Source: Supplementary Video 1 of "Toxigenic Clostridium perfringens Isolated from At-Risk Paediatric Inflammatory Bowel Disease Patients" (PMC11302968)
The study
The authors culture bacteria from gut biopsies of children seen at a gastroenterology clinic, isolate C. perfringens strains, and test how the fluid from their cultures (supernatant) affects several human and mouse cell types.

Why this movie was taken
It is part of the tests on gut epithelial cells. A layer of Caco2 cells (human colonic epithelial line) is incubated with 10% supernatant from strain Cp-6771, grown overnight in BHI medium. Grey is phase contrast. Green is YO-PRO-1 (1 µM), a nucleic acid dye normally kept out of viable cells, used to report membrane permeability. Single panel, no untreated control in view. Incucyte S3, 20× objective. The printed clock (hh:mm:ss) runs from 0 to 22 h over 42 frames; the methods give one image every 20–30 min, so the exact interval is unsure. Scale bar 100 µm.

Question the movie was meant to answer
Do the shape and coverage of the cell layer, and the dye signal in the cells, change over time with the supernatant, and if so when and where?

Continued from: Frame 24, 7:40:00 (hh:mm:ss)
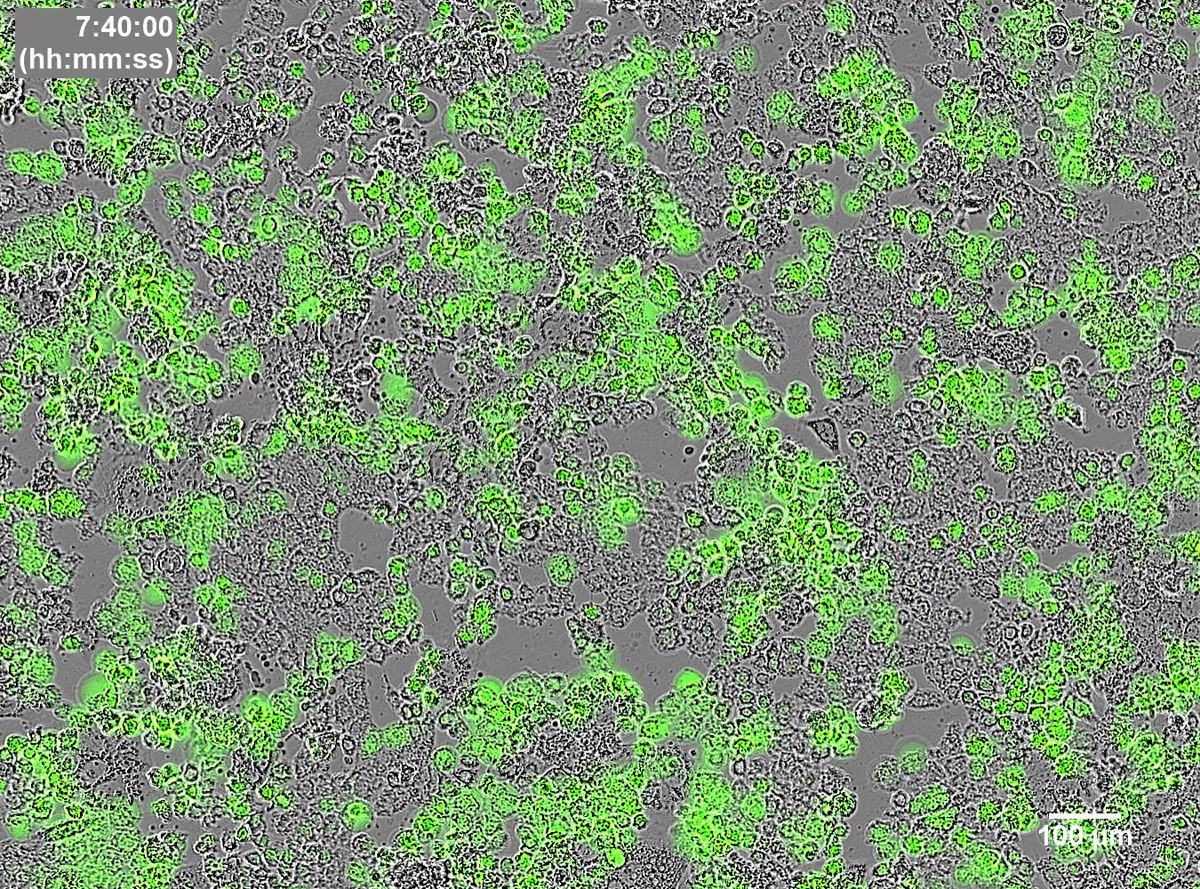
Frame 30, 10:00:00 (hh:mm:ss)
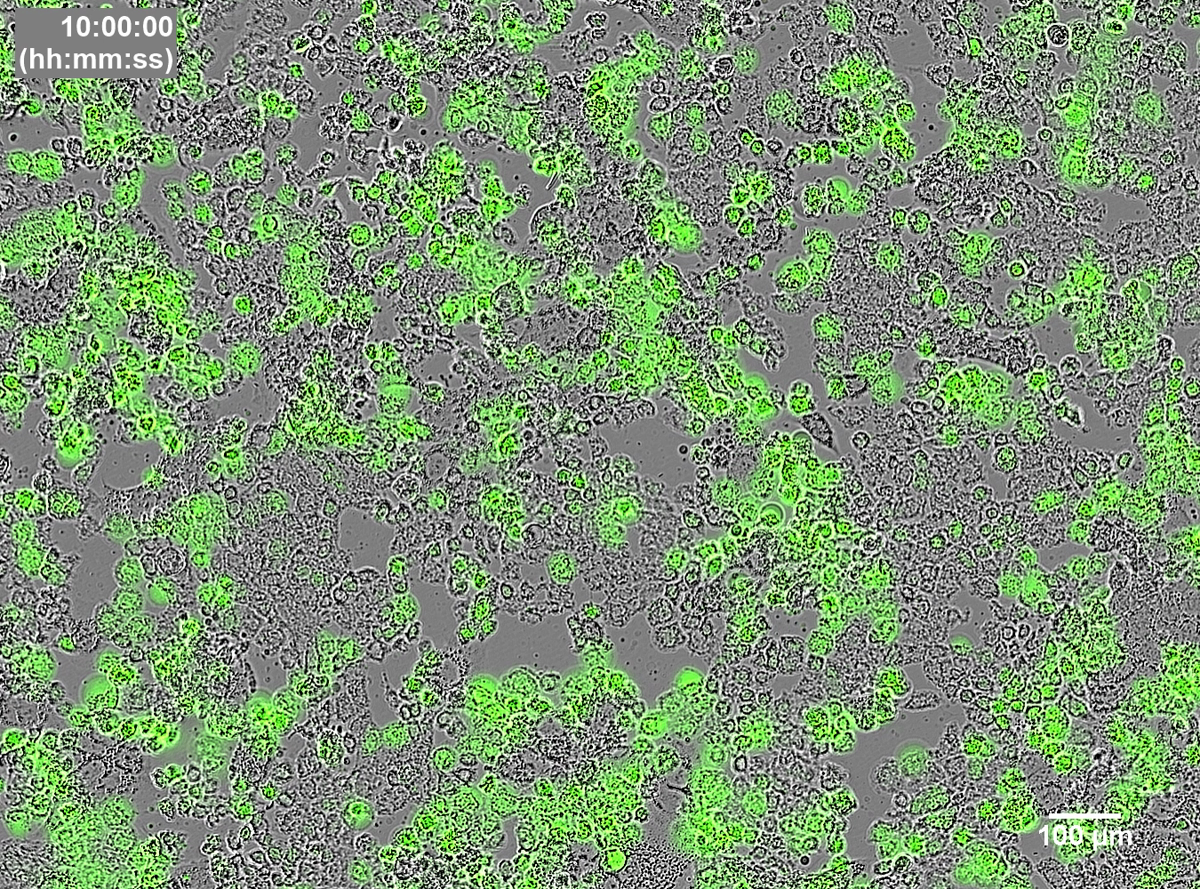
The remaining living-looking Caco2 cells now reshape the gaps around them, while the dead layer slowly decays. The clear area near the left edge grows about fourfold, mainly from 8:00, as the flat, dye-free cells that had spread there withdraw their margin and round up into a denser band full of small vesicles. The edge they leave is smooth and concave, as expected of cells pulling on fixed attachments, so this opening is probably contraction by living or dying cells rather than passive loosening.

In the upper left-centre, another gap extends downward between islands, almost entirely between 9:00 and 10:00, and fine needle-like strands cross its edge. Contraction, failing adhesions or enzymes in the supernatant could each open it. A crowded, sharply rimmed, dye-poor clump beside it loses its refractile edges as YO-PRO-1-positive nuclei become clearer, consistent with delayed leakage or shifting nuclei.

The triangular cell right of the central gap still excludes the dye. By 10:00 it has broadened and shifted toward the labelled cluster, which suggests that it is starting to migrate.

YO-PRO-1 fades in several older clusters, probably as nucleic acid degrades or washes out. Most gaps stay unchanged.

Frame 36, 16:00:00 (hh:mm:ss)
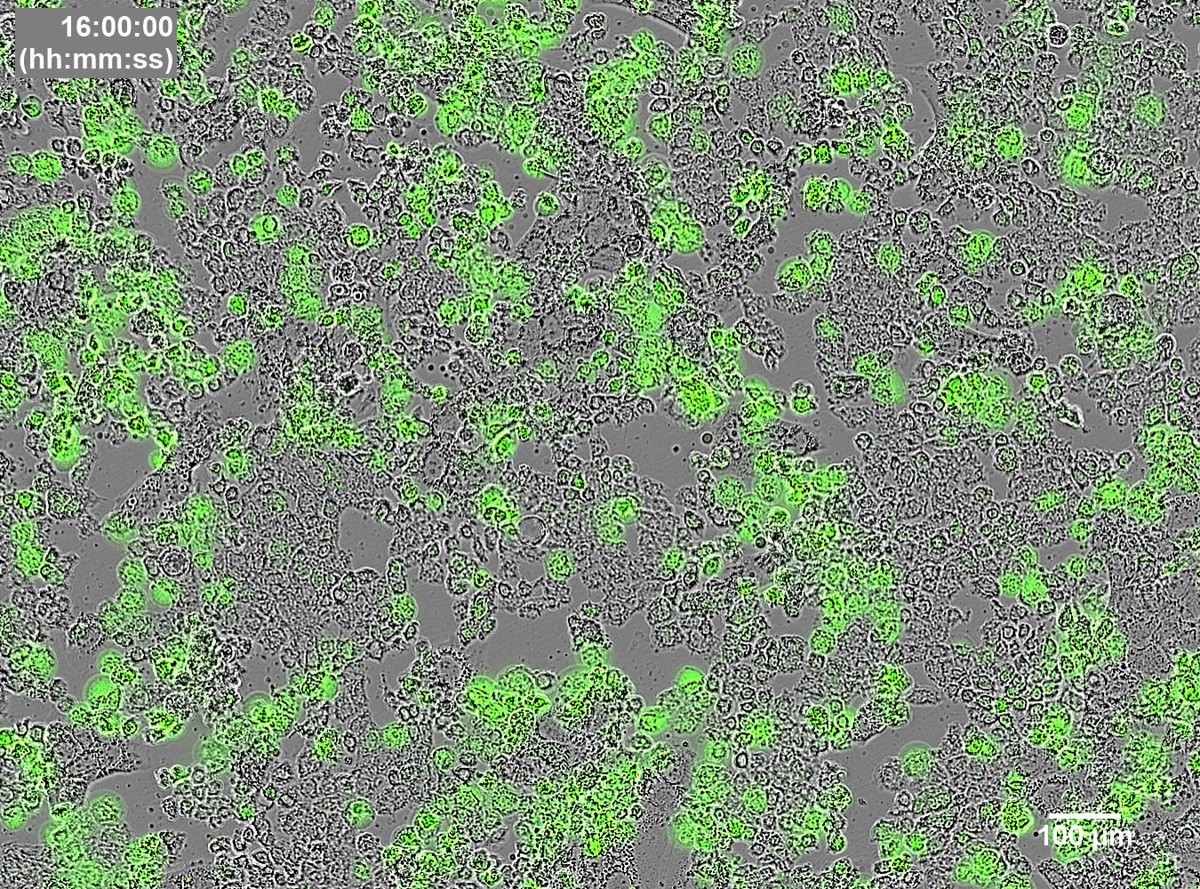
A surviving minority of Caco2 cells migrates over a layer that is otherwise decaying. The dye-free, triangular cell at the right of the central gap leaves its place after 10:00, trails thin processes behind it, and by 12:00 lies flattened along the labelled cluster, about 25–30 µm from where it was. It remains there at 16:00, without signal. Its departure helps open the central gap to the right, so this widening is partly a cell moving off rather than bridging material breaking down.

In the upper right, dye-poor cells push a smooth, curved front about 30 µm into a neighbouring gap, mostly between 12:00 and 14:00, and cut its open area by more than a third since 10:00. That is the clearest partial resurfacing so far. Flat, dye-poor cells also become more evident beside the upper gap, and the band beside the left-hand gap is stretched between smooth, concave edges. At the bottom centre, granular material withdraws and exposes substrate. A rounded, dye-free body present near the upper-right front since 11:00 repeatedly changes shape and temporarily loses its sharp rim at 16:00.

YO-PRO-1 thins in many clusters while their granular remnants stay put, probably as nucleases, whose source is unknown, degrade nucleic acid or as it washes out. Bleaching could add to it.

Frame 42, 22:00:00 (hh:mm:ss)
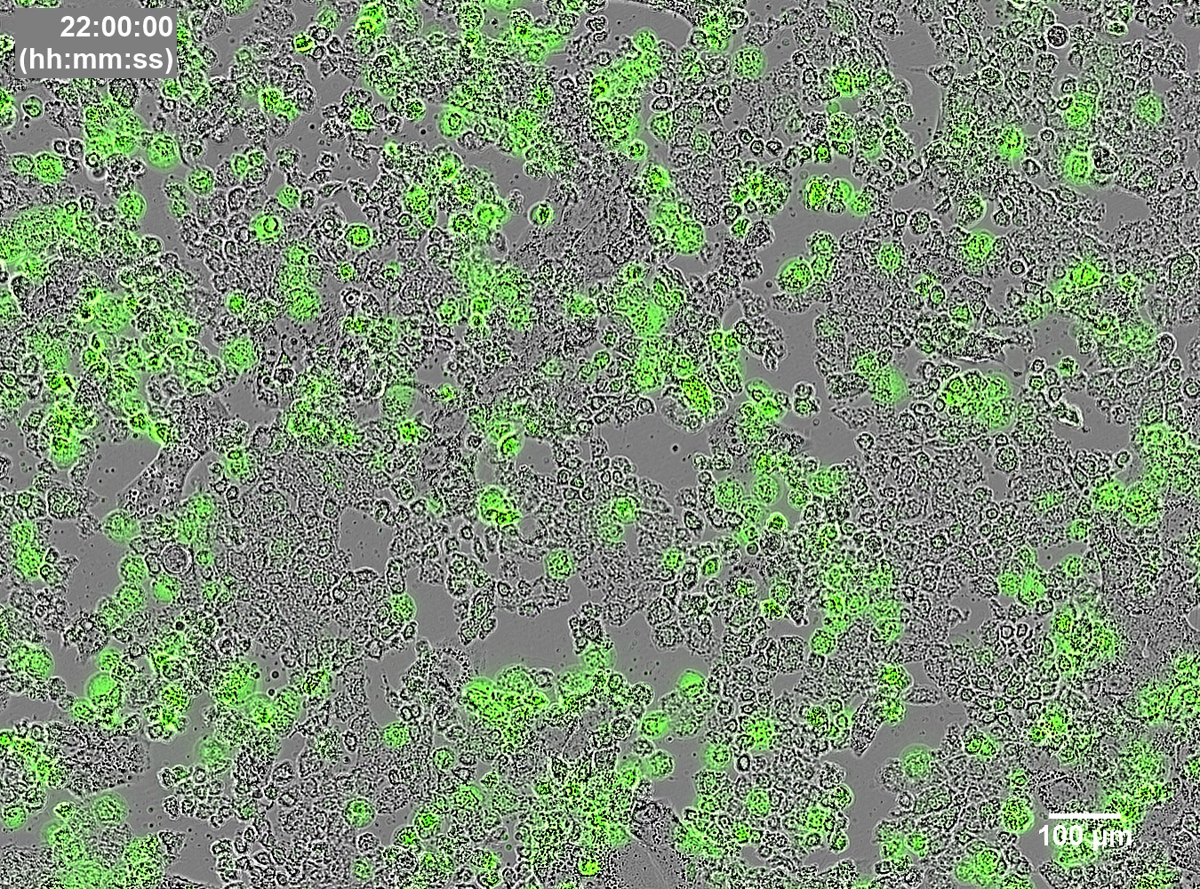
A few Caco2 cells probably still live and move within the dead layer, although they restore little of it. Beside the left-hand gap, the dye-poor band keeps the smooth, concave edges and anchored ends it had by 16:00, as expected of adherent cells under tension. Beside the upper gap, flat, striated, dye-poor cells now occupy a broad patch where signal was common at 5:40. The migrant next to the central gap is still attached and dye-free, though more compact and granular. At the bottom centre, a dark, dye-free cell stays stretched between two clusters while the substrate below it is laid bare, mainly between 16:00 and 18:00. Dead debris would be less likely to hold such edges, but without a viability marker survival is unproven.

The front in the upper right holds its advance into the gap but gives back a little ground, so resurfacing there has stalled. The rounded body near it excludes YO-PRO-1 until 21:00, then shows clear signal at 22:00: cells can still lose membrane integrity almost a day in.

YO-PRO-1 fades further below the central gap while granular remnants remain, consistent with continuing nucleic acid loss. Most gaps keep their outlines and none is sealed. The movie thus ends with early, widespread permeabilisation and lasting disruption, but probably incomplete killing; without a control, it cannot assign the cause to a particular toxin.

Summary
Caco2 cells form a junction-bound sheet whose intact membranes should exclude YO-PRO-1. At clock 00 the sheet is confluent, with weak, diffuse signal already in many cells. By 20 min the dye covers almost 60% of the field, marks compact nuclei, and polygonal borders give way to rounded, granular bodies, so permeabilisation is rapid and widespread. This speed suggests direct membrane attack, probably by a secreted pore-former or phospholipase, though neither was tested here. From 40 min to 1:20, diffuse signal has fallen, nuclei stand apart in granular remnants and gaps open. Until about 3:40 remnants clump and gaps widen; later gap growth is slower but continues. Signal creeps up to about 5:40 as holdouts fail one by one, then falls, more likely through nucleic acid loss than recovery. From 3:20 onward a dye-free minority flattens and moves: one cell spreads, then migrates after 10:00, another group spreads and contracts, and a front partly re-covers a gap between 12:00 and 16:00. No gap is sealed.

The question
The movie answers the question clearly for timing and place, but only partly for cause. Dye signal and cell shape change across most of the field between 00 and 20 min. Coverage falls through scattered gaps rather than wholesale detachment: by a conservative estimate, clearly bare substrate is under 1% at 40 min, about 4% at 3:40, 7% at 10:00 and 8–9% at 22:00. About half the loss comes by 3:40. The 10:00 and 22:00 frames show lasting disruption and declining, patchier signal. In the companion movie, colonic organoid-derived cells given the same supernatant stay mostly intact, with only scattered signal, so outcome depends on the target cells; that movie is not an untreated control. Without an untreated or BHI-only control, neither the baseline signal nor the injury can be firmly attributed to the supernatant. Exact onset within the first 20 min, the responsible factor and the fraction of cells killed remain unresolved.

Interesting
First, YO-PRO-1 fades while dead remnants persist. Nucleases from bacteria or dying cells may digest DNA, so late dye counts could understate death. I am confident of the fading but unsure of its cause. Signal rose during the first hours of imaging, which argues against bleaching as the main cause, but bleaching and washout remain possible. Nuclease-inactivated supernatant, fixed DNA staining and reduced illumination would separate these.

Second, neighbouring cells fail hours apart, and a dye-free minority spreads, contracts and migrates. Staggered failure is secure; survival of a few cells is likely. They may have avoided damage or resealed: HeLa cells given perfringolysin O and then washed recover membrane integrity over 12–24 h [PMC6669444], although here the supernatant was apparently left on. Differences in membrane cholesterol, repair or exposure could protect them. Calcein loading, regrowth after washout and cholesterol depletion or repair inhibition would test it.

Third, permeabilised remnants stay attached for a day while gaps open slowly between them. Membrane integrity and substrate adhesion may therefore fail separately. Early gaps may open through residual actomyosin or elastic tension, and at least one later gap opens as flat, dye-free cells contract. The uncoupling is well supported; the early force is a guess. Blebbistatin, with imaging of actin, E-cadherin and focal adhesions, would test it.

